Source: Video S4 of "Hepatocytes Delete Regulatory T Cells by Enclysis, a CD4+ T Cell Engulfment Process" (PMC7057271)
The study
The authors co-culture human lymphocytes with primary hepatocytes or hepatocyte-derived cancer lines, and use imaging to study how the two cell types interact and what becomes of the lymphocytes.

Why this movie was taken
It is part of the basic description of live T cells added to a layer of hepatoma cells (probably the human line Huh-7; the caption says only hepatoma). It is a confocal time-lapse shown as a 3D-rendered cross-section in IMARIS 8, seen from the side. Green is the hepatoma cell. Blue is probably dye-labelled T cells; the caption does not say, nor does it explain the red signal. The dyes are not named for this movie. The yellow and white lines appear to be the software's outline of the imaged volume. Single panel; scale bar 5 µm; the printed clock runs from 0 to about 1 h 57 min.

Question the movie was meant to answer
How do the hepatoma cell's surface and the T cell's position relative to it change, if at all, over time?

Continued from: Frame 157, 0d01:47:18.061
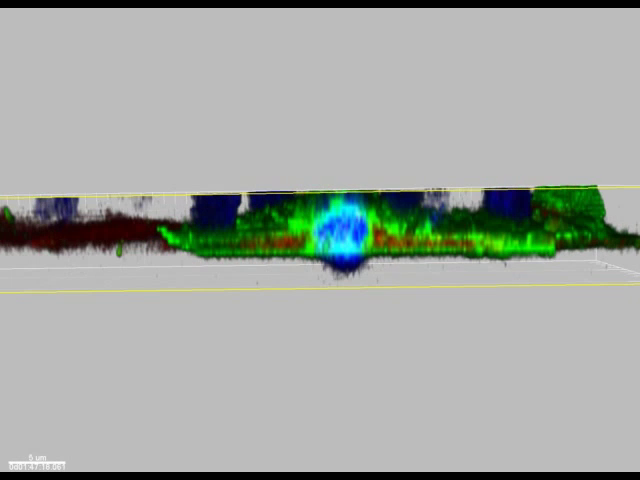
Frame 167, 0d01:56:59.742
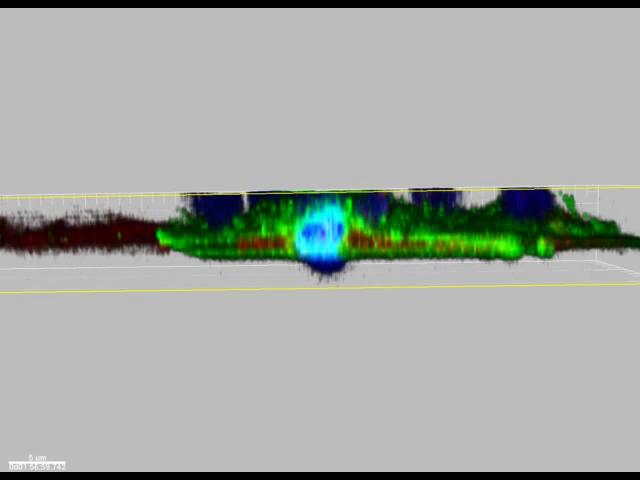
The hepatoma cell still holds its T cell nearly an hour after the deep cup appeared, and the T cell has shifted about 3 µm toward the neighbour while the hepatoma's edge there stays put. The overlapping shell and the flanking second signal shift with it, so the T cell probably moves inside the hepatoma with its wrapping, parting the cytoplasm as it goes. T-cell motility or host cytoskeletal forces could drive this.

The shell now looks thicker and the distinct T-cell interior smaller, which could mean closer wrapping, label transfer or a changed orientation; it does not show digestion. The roof looks less distinct in this view because fainter T-cell signal, probably other T cells, lies above. A companion section, however, cuts the T cell with hepatoma signal all round it and above it, and from above the surface remains closed, so enclosure has now lasted at least 20 minutes.

At the far end, the tall sheet has collapsed to a low, ragged slope and a narrow gap splits the strong base, fitting ruffle collapse and local retraction. Across the movie, hepatoma folds came and went, but this one T cell stayed deep.

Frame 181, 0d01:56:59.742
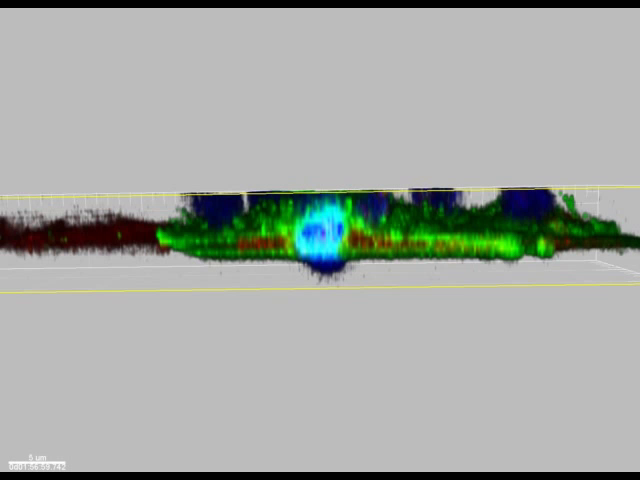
The hepatoma cell and its deeply seated T cell show no new behaviour, because the clock still reads 1 h 56 min 59 s and this is the last recorded moment held on screen. It adds no evidence about the T cell's fate.

The held view does set this T cell apart from its companions. Several others overlap the same hepatoma's upper surface, but their visible lower ends stay in its upper part, without a bright shell and without parting the second signal. Uptake here therefore looks selective, perhaps depending on adhesion strength or on the T cell's own state. In other work, regulatory T cells were engulfed about three times more often than other CD4+ T cells (PMC7247839); this movie does not identify the subset. The deep T cell also looks brighter here, but views from above show several free T cells just as bright, so that difference probably comes from where the section cuts.

My statement that "this one T cell stayed deep" relies on matching cells across ten-minute gaps. Its small shifts since the cup formed make that likely, but not certain.

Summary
The hepatoma cell is a flat, adherent host with an active upper surface, and T cells contact or crawl over it. From 0 to 39 min it raised and rebuilt spikes, sheets and folds, most of them beside one T cell, probably by local actin assembly. Loose folds became a cradle at 20–39 min, a complete collar by 49 min and a deep, close-fitting cup by 58 min. From 1 h 08 min to 1 h 28 min the T cell's top still showed through a smaller opening. By 1 h 37 min hepatoma surface covered it, and it remained covered, as a rounded body about 8 µm wide inside a shell, to 1 h 57 min. Other T cells stayed shallow. Meanwhile the hepatoma's edge crept about 9 µm toward its neighbour by 1 h 18 min, then wavered. In other work hepatoma cells enclose live CD4+ T cells with ruffles and lamellipodia, independently of the RhoA/ROCK pathway that entosis needs (enclysis, PMC7247839). This sequence fits that host-led uptake, though the T cell may contribute.

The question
Both change. The hepatoma's surface goes from spikes at 0 min to tall folds at 20–39 min, a collar at 49 min, and a cup whose rims follow a T cell at 58 min. The T cell goes from overlapping the upper surface to lying deep within the hepatoma's thickness at 58 min, and is still there at 1 h 57 min. Other T cells remain above or in the upper layer. This side view alone cannot prove enclosure, because the volume cuts off the top and cells overlap. Companion views of the same recording show the surface closed over the T cell from 1 h 37 min, though not whether a fine pore remains. Ten-minute gaps make it likely, not certain, that it is the same T cell throughout. Sizes follow those calibrated views, because the printed bar makes the cells look nearly half their true width.

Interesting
1. The second signal inside the hepatoma is parted around the deep T cell at 1 h 57 min. It fills neighbouring cells but spares their nuclei, so the T cell probably displaces host cytoplasm. Confidence is fairly high. Nuclear and organelle markers, with horizontal sections, would show what else moves.

2. Only one T cell was raised a collar and went deep, while others on the same hepatoma met low surface. It may differ in adhesion, activation, viability or subset; regulatory T cells are taken up about three times more often in other work (PMC7247839). Its apparent extra brightness is probably from the section. Confidence is moderate for selectivity and low for cause. Subset, viability and activation reporters on many tracked T cells would test it.

3. The shell of overlapping signal moves with the T cell. It could be wrapped host membrane, or host label taken up by the T cell. I favour wrapping, with moderate to high confidence, because the folds can be followed into a collar and then a roof. A cell-impermeant dye added outside would test sealing; sorting T cells afterwards would reveal transferred label. Separately inhibiting Arp2/3 in the host and contractility in the T cell would show which drives entry.

